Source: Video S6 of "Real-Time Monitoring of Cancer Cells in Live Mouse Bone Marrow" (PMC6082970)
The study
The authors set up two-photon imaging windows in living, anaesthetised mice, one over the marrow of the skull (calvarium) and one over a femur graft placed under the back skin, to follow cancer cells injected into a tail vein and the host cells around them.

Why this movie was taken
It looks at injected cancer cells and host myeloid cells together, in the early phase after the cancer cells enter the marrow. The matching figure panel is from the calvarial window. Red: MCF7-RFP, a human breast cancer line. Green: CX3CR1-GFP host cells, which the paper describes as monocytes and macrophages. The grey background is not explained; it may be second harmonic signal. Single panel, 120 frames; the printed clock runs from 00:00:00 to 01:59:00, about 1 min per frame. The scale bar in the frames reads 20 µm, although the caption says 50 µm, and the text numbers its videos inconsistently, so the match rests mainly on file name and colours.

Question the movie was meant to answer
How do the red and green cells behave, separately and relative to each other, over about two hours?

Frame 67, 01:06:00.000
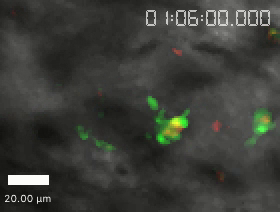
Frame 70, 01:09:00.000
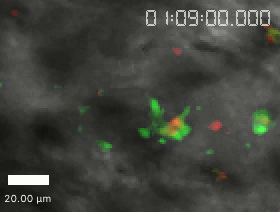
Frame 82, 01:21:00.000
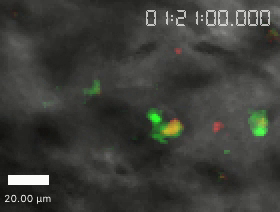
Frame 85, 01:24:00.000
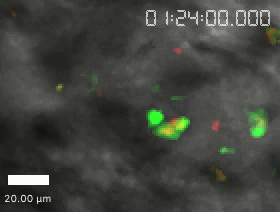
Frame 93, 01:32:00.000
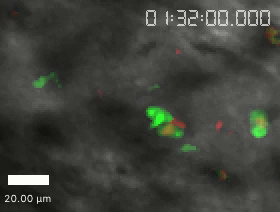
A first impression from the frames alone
A spur of tumour material enters a phagocyte arm, then goes when the arm goes. Seen: at 84-85 min RFP reaches into a bright GFP arm with only a sliver of pure RFP between two mixed regions, and the RFP body is about 15 µm long. By 88 the arm and spur are gone, a bare lobe remains and the length is about 12 µm. The nearby isolated RFP body and the lobed macrophage stay visible at 88, which argues against a large field-wide focus loss. Inference: elastic pulling, failed engulfment or an abortive bite. Known: some phagocytes nibble living cells (trogocytosis). No separated RFP piece leaves with the arm.

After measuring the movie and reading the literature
Phagocyte arm briefly overlaps a tumour-cell lobe
In one episode in living mouse marrow, a phagocyte's arm overlapped one lobe of a red tumour body for about five minutes; the lobe's red signal fell by about half from its peak, but a bare red lobe was still there after the arm left, so the movie cannot tell a pull from passing cover.

The decisive test, whether the red lobe lay inside the arm or only under or over it, cannot be run: each time point is one 2D view. The count is one body, one episode. Within that limit, the first half of the reader's observation holds and the second holds only in part.

At frames 84-88 a bright arm covers the east lobe of the red body. The red beneath it is real, since bright green-only cells show almost none, and at frame 86 a dim gap nearly separates the lobe. Body length falls from 13.7 to 11.1 µm by frame 89, or 15.5 to 12.1 at a looser threshold, matching the reader. Drift is negligible.

Does the lobe go when the arm goes? Two measurements favour the reader. Red in a fixed lobe box falls to 0.46 of its frame 85 value by frame 89, a larger fall than 95% of four-frame changes, and its brightest tip dims in the minute the arm leaves. Others oppose. Most of that loss came at frames 85-86, with the arm still there, when the whole pair dimmed by a fifth. Across the departure itself the box keeps 68% of its red, which turns from overlapped to bare, and a bare lobe remains, within 1 µm of the old centre, to the end. Whether it is the same lobe is inferred.

I counted every arm withdrawal in that box: lobe red halved or worse in 2 of 4 and changed little or moderately in the other 2. The body was also long at frames 112-117 with almost no arm, and length follows arm brightness only through this episode and at low thresholds. In Video_3 red length and green do rise together in 5 of 5 bodies, but arms are unresolved there and shared brightness change could cause it.

I favour passing cover or cupping of a lobe that itself shifts slightly (about 50%), over an abortive pull (about 25%), a local tilt (13%) or cargo already eaten (9%). Cause is untested, and I claim nothing beyond this one pair.

The source paper shows this pair in Fig. 2A as 'engulfment' and reports survival despite sustained contact, but not this episode; Figs 1, 2, S1, S3 and S5 add nothing on it. The proposed mechanism is in print: protrusions drawn into cultured macrophages sometimes retract unpinched (PMC13253326), and target cells can change shape unaided (PMC3022012). What would be new is only an in vivo, micron-scale case, which this movie cannot establish.

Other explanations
1. Abortive pull or partial engulfment with recoil (about 25%). For: lobe red halves between f85 and f89, tip dims with the arm's exit, narrow link at f86, halving in 2 of 4 withdrawals. Against: the main loss came before the arm left, 2 of 4 withdrawals show little loss, a bare lobe remains, and an unarmed lobe is as long later.
2. Tilt or depth change local to this pair (about 13%). For: pair red fell 21% at f85-86 with the arm present, and the view is 2D. Against: isolated body and lobed macrophage do not follow pair red (r=-0.09 and 0.01), which excludes a field-wide but not a local change.
3. Red already eaten, lying in the phagocyte and moved with it (about 9%). For: the base of the body stays mixed in colour; the authors call it engulfment. Against: red remains bare where the arm was.
4. Completed bite (about 2%). No red piece seen leaving in f89-98; sub-micron bites are below resolution.
5. Bleed-through, drift or splice (about 1%): excluded by checks.

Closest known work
NEAREST, opened: PMC13253326, 'Submicrometre sampling of living cells by macrophages'. Target protrusions stretch into cultured marrow-derived macrophages, often pinch off a vesicle, and 'in some cases' retract without detectable pinching. Same: the mechanism the reader proposes. Differs: B16 cells in vitro, 3D super-resolved, vesicles about 0.05 µm³ or less; here a lobe several µm wide, in vivo, 2D. Left as new: only a possible in vivo, micron-scale example, unproven (1 episode).
PMC3022012 (opened at passages): B-cell uropods form and reverse even without a macrophage, so target shape change need not be pulling. Differs: antibody-coated lymphocytes in vitro.
PMC12716991 (opened at passages): target cortical tension sets bites versus whole engulfment. Differs: opsonised, in vitro.
PMC8585483 (abstract only): targets are constricted during phagocytosis.
PMC6082970 (source, opened): this pair, sustained contact or engulfment without clearance.

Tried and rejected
Bleed-through, drift, splicing: rejected. Field-wide focus loss: rejected; local depth change stays open. A lasting length/arm coupling: circular-shift p = 0.01 at thresholds 30-40 with short detrending, gone at threshold 60 and without f79-95. A fragment leaving: not seen in f89-98. My own first claim, that the lobe simply stayed put: narrowed, because box red fell to 0.46 of its f85 peak, outside 95% of 4-frame changes. Pair red tracks red length at thresholds of 40 and above (r=0.22-0.56), so part of the length change is how much red is displayed. Video_3: positive length/green correlations in 5 of 5 bodies, not interpretable as arms.

